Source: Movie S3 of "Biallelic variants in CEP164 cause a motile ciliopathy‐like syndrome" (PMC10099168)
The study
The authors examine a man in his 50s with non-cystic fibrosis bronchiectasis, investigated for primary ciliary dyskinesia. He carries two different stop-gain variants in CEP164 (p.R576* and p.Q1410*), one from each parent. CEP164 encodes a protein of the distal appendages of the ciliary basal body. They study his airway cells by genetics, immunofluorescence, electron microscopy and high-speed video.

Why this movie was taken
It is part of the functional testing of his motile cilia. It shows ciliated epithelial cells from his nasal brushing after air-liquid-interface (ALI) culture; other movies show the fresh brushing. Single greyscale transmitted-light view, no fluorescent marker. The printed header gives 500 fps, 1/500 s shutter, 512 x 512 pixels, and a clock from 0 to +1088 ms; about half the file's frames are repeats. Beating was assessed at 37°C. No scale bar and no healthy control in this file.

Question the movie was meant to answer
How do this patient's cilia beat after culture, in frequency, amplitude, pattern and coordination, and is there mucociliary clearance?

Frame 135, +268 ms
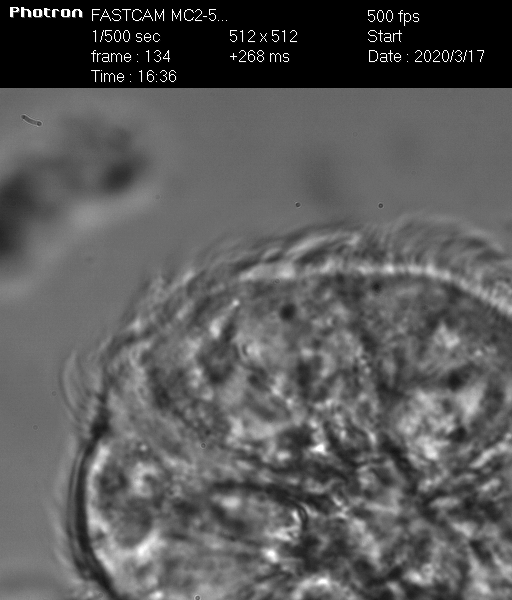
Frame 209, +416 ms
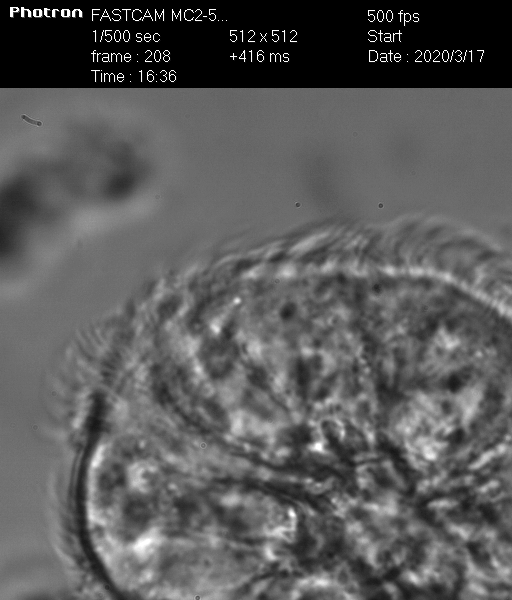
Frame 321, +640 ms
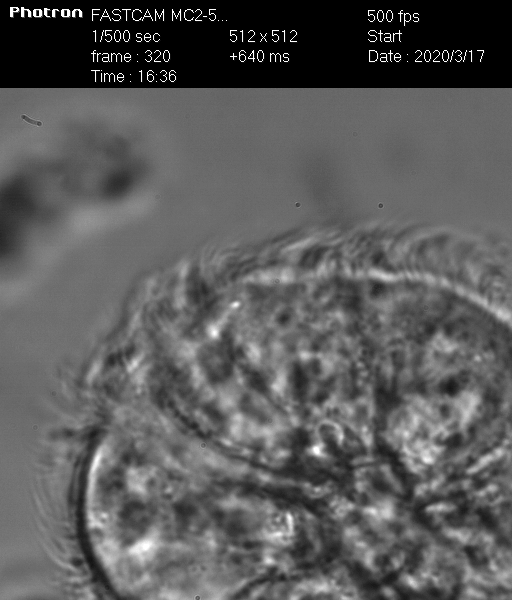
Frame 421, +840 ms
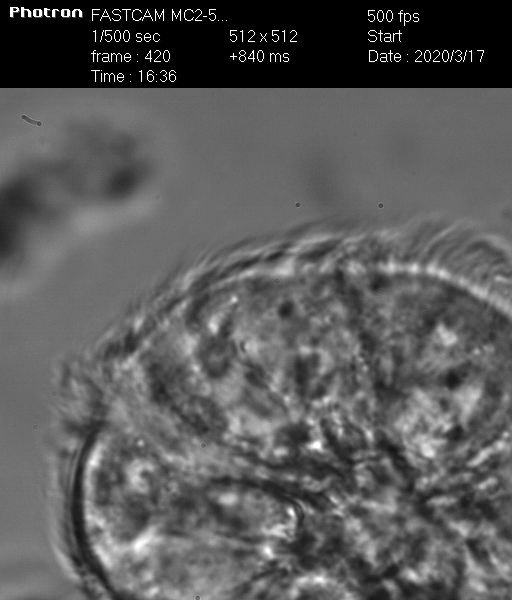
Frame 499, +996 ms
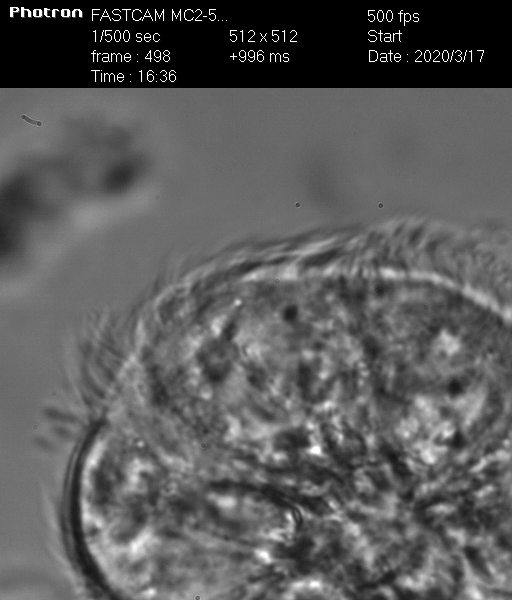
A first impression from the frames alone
The wave on the upper cells appears to travel in the same direction as the presumed power stroke (symplectic). Seen: the erect state passes from the shoulder side toward the apex with a lag of 5-15 ms, and at frame 529 cilia at the far edge stand raised while the middle of the array is already low. The straightened cilia also sweep away from the shoulder and then rest low. Inference: wave and sweep share a direction, which is a symplectic arrangement. Established: mammalian airway waves are usually described as antiplectic or oblique, and airway cilia rest at the end of the effective stroke, which supports calling this sweep the power stroke. The notes treat the lag as metachronal coupling but do not compare its direction with the stroke. The reading could fail if the sweep is really recovery, if recovery swings out of plane, or if curvature and rocking create the apparent lag.

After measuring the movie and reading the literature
Patient's cilia: local lag, no steady single wave
In one one-second movie of cultured airway cells from a patient with CEP164 variants, cilia on part of one cell sweep slightly later in the direction of their fast stroke, but past the top of that cell the order reverses, so one wave does not explain the whole row.

Tests I could not make come first. No particle gave the fluid direction, there is no top view or healthy ALI clump, and the movie holds 13-15 beats of two cells. The effective stroke is therefore inferred, and nothing can be tied to CEP164.

The reader saw the erect state move from shoulder to apex in the direction of the sweep and called it a symplectic wave. One stretch supports this. After removal of the clump's rocking and unrolling of the ciliary layer, cilia at the apex (s=230) follow those at s=130 by 8.5 ms by lean and 8.3 ms by optical flow, in 13 of 13 blocks by each measure and in 14 of 14 sweep peaks. The lag is the same without registration. At the apex the rightward sweep is about three times faster than the return, and cilia cross over nearly straight, as in an effective stroke.

Even within that cell the gradient is uneven. By flow the lower shoulder is itself late, leaving under 1 ms from s=70 to 230; lean from 90 to 170 is slightly reversed in 11 of 13 blocks; and a noisy height marker gave the opposite sign at the apex.

Past the apex the order turns round. Position 330 sweeps before 230 in 13 of 13 blocks by both measures and in 14 of 15 peaks. Frame 529 misleads: the raised cilia at the far edge were lying to the right and are moving back left. The comparison of 130 with 330 is split, earlier in 12 of 13 blocks by lean but 5 of 13 by flow. In the right cell leftward motion is slightly the faster, so its power stroke is unknown.

The right side's lead grows by about 28 ms, mostly late in the movie by flow. Two weakly coupled cells with different rates would explain this, but so would a single phase slip, and fitted frequency changes gradually rather than at the boundary. I put the two-cell account at 0.45 and the absence of one fixed wave at 0.75.

The source paper reports improved coordination, 14.5 Hz and an undefined 'staggered beat'; Figure 1 has no ALI beating data. The nearest paper I opened finds predominantly symplectic waves in tracheae of six species, so even the local finding is not surprising; frequency patches are known in zebrafish. Both brushing movies were opened, and neither could test direction.

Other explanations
1. One symplectic wave over both upper cells (the reader's): 0.1. For: s=130-230, 13/13. Against: s=230-330 reversed, 13/13 by both measures; frame 529 shows a return stroke. 
2. One antiplectic wave: 0.1. For: 230 to 410 negative in 13/13 and 12/13 blocks, clearest late. Against: 130-230 runs the other way; the first blocks by flow are nearly synchronous on the right. 
3. Slow phase wander or one phase slip without a lasting rate difference: 0.35. For: late step in flow, short movie. Against: lean drifts more gradually. 
4. Lag from rocking or curvature: 0.05 for s=130-230, since registration, layer and method do not change it; higher (0.2) for the far right, near the frame edge. 
5. Fast sweep is recovery: 0.2 in the left cell. The bend test did not separate strokes (shoulder 7° against 12°, apex 16° against 18°) and no flow direction was found. In the right cell speed slightly favours leftward, so 'with' or 'against' the stroke is undefined there. 
6. Oblique wave seen in projection: 0.4, compatible with the best explanation. 
7. CEP164-specific effect on wave direction: 0.03, untested; symplectic waves occur in normal animal tracheae.

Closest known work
Nearest, PMC8827335 (opened at keyword passages): tracheae of six species show predominantly symplectic metachronism, and its authors say they do not confirm the accepted antiplectic picture. Same: wave and stroke share direction in airway. Differs: healthy excised animal tissue seen from the surface with measured transport. 
PMC9940908 (opened at keyword passages): zebrafish nose and brain; frequency patches, cilia on one cell likely share a frequency, no global synchronization. Same: local order, regional differences. Differs: species, health. 
PMC7468155 (opened at keyword passages): beat timing differs between nearby ciliated cells. Differs: no phase gradient. 
PMC11444503 (opened): metachrony in human bronchi and ferret trachea; no symplectic or antiplectic passage returned. 
PMC5747467 (opened): CEP164 knockout mouse; keyword hits only in references. 
PMC4528573 (not opened; search listing): Volvox phase defects, a lead only. 
Left as new: only the measured phase profile in this one patient clump.

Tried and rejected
Ciliary-layer height as a phase marker: noisy, and it gave the opposite sign at s=230 (-7.6±2.1 ms), so it does not support the lag; not used because values jump by up to ±35 ms. Bend as a power-stroke test: inconclusive on the left, spoiled by angle wrap on the right. Particle tracking: 7 tracks, all on or near the upper-left debris, no flow direction. Kymograph streaks too few to use. First patch registration saturated at 11 px and was redone. Lower shoulder s=10-50: phase locking 0.11-0.47, dropped. Body recoil as a force test was not quantified.

